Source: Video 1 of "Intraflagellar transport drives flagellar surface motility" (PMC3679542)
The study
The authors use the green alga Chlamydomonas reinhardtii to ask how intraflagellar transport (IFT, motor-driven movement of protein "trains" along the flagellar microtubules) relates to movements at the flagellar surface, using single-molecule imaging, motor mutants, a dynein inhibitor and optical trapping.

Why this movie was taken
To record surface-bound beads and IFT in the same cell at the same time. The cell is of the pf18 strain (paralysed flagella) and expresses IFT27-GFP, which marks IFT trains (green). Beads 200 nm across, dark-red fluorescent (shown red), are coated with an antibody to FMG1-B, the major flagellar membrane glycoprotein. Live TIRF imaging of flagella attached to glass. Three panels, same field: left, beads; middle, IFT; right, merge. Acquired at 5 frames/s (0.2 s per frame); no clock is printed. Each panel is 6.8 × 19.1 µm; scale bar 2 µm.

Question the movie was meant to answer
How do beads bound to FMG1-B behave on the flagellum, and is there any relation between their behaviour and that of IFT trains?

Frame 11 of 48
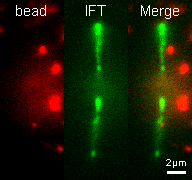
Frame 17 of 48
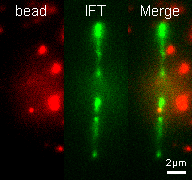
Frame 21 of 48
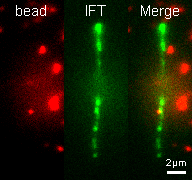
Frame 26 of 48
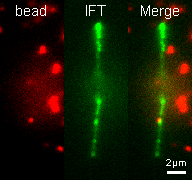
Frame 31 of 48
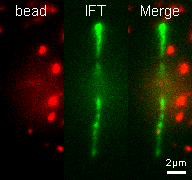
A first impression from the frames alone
Baseward and tipward runs use opposite sides of the flagellum. Seen: the bead covers the same stretch twice. On the baseward run (about frames 11-15) it lies on one side of the IFT27 line and looks dim. On the tipward run (about frames 22-29) it lies on the other side and looks bright. In the wandering phase its brightness also follows its side. Established: TIRF brightness falls with distance from the glass, and anterograde and retrograde trains use different tubules of a doublet, only tens of nm apart. Inference: a 0.3 µm shift is too large for an A/B tubule swap, so the bead probably changed doublet or membrane sector between runs. Direction may therefore be chosen by which doublet FMG1-B couples to. One run each way could be chance.

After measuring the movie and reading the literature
Bead switches flagellum side between opposite runs
One bead pulled along an algal flagellum toward the cell lay on one side of it and then crossed to the other side before being pulled back to the tip, but with a single run each way nothing shows that side decides direction.

In one bead, with one long run each way, the first reader's description holds. Whether it means anything cannot be told: the test needs many reversals, and no other movie opened contains beads.

Against the IFT27-GFP line in the same frame, the bead lies 0.19-0.29 µm to the right while moving toward the cell (frames 10-15) and 0.09-0.23 µm to the left afterwards, including the tipward run. In four of four frame pairs matched along the flagellum it differs by 0.36-0.40 µm. Stationary beads, frame differences and the green channel rule out drift, duplicates and bleed-through. The swing is near the maximum for a 200 nm bead around a flagellum about 250 nm wide, so a change of flank is likely (inference).

The dimness of the baseward run is real, at least 1.6-fold. But the bead later dims more than threefold without changing side, so brightness is not a reading of side alone.

Of large frame-to-frame steps, 6 of 7 on the right go baseward and 17 of 19 on the left go tipward. These are nearly all from two runs, so they are about two independent observations. Against the rule, the bead crosses to the left while still moving baseward (15-17), and only one of three crossings immediately precedes a long run.

Could the bead have followed a train to another doublet? I first took the small shift of the adjacent train, 0.25 px, as evidence against this. A positive control reversed that: an injected 1.8 px shift is recovered as only 0.5-0.7 px. The test cannot decide. The GFP line is equal in the two runs but lies 0.3 px nearer the bead in the wander between them.

The most likely account extends the source paper's: a bead leaves one train, moves freely, and rebinds another. Here that movement includes changing flank. Free membrane diffusion is not comfortable, because the drag measured for larger beads is too high for a 0.28 µm jump within one frame. This bead must be more loosely held, or swing on a link. The cause was not seen.

The paper's figures of this experiment plot axial position only, and the trapping and drag figures viewed do not treat side. Direction-specific doublets were proposed for trypanosomes (PMC4015504); Chlamydomonas trains are reported to separate by tubule within doublets (PMC11770126). What remains new is one bead's change of flank between opposite runs. Three-dimensional tracking of many beads through reversals would settle it.

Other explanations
1. Side (doublet or membrane sector) selects direction, the first reader's view: about 10%. For: 23 of 26 large steps, one crossing just before a run, and a retrograde-side train displaced 0.25 px toward the bead, compatible with a true shift of up to ~1 px given the poor recovery. Against: three exceptional steps; continued baseward motion at crossing; only two independent runs. Anterograde and retrograde trains are reported to sort by tubule within doublets, which does not require different flanks.
2. Swing on a flexible link without change of membrane sector (a version of the best explanation; about half of its 70%). For: one-frame jumps and the high membrane drag. Against: the side is stable for 6 and >30 frames.
3. The bead follows its train to another doublet by chance, with no effect on direction: about 15%. Mixed: GFP line shift equal in both runs (-0.54±0.05, -0.52±0.09 px) where an injected swap gave 0.3-0.4 px; but during the left-side wander (16-21) the line lay 0.3 px further left, toward the bead.
4. Drift, misregistration, duplicates, two beads: about 5%. Against: stationary beads, one bead in every frame, and a fixed registration error cannot change between runs.
Brightness: height in the evanescent field is plausible, but no dip was seen on crossing the midline (frames 2-3 and 8-9), so passage over the top is not demonstrated.

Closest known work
PMC3679542 (source; opened): same bead; axial detachment, diffusion and rebinding; what is left as new is only that one bead also changed flank between runs.
PMC4015504 (opened passages): proposes that some doublets are direction-specific tracks in trypanosomes, not established in Chlamydomonas; close to the reader's idea, without beads.
PMC11770126 (opened passages): anterograde trains on B-, retrograde on A-tubules, citing Stepanek & Pigino 2016 (not opened); trains, not surface cargo.
PMC4519114 (opened): train ultrastructure; no bearing on side.
PMC3736543 (abstract only): ciliary receptors mostly diffuse, with short directed bouts.

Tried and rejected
Drift, duplicates, bleed-through and two-bead swap: rejected.
Withdrawn: my first claim that the train's small shift argues against a doublet swap. Injected spots shifted 1.8 px were recovered as 0.5-0.7 px, and 0.3-0.4 px by the line test, so the observed 0.25 px train difference decides nothing; two of its six retrograde frames (14, 15) also overlap a bright anterograde train.
Direction-resolved lateral train position: anterograde minus retrograde -0.4±0.2 px (bead's flagellum), -0.7 px (other flagellum), +0.1 to +0.2 px with scatter 0.5-1 px (Video 4); inconsistent sign, no positive control, inconclusive.
Brightness as a general marker of side: fails in frames 16-48.

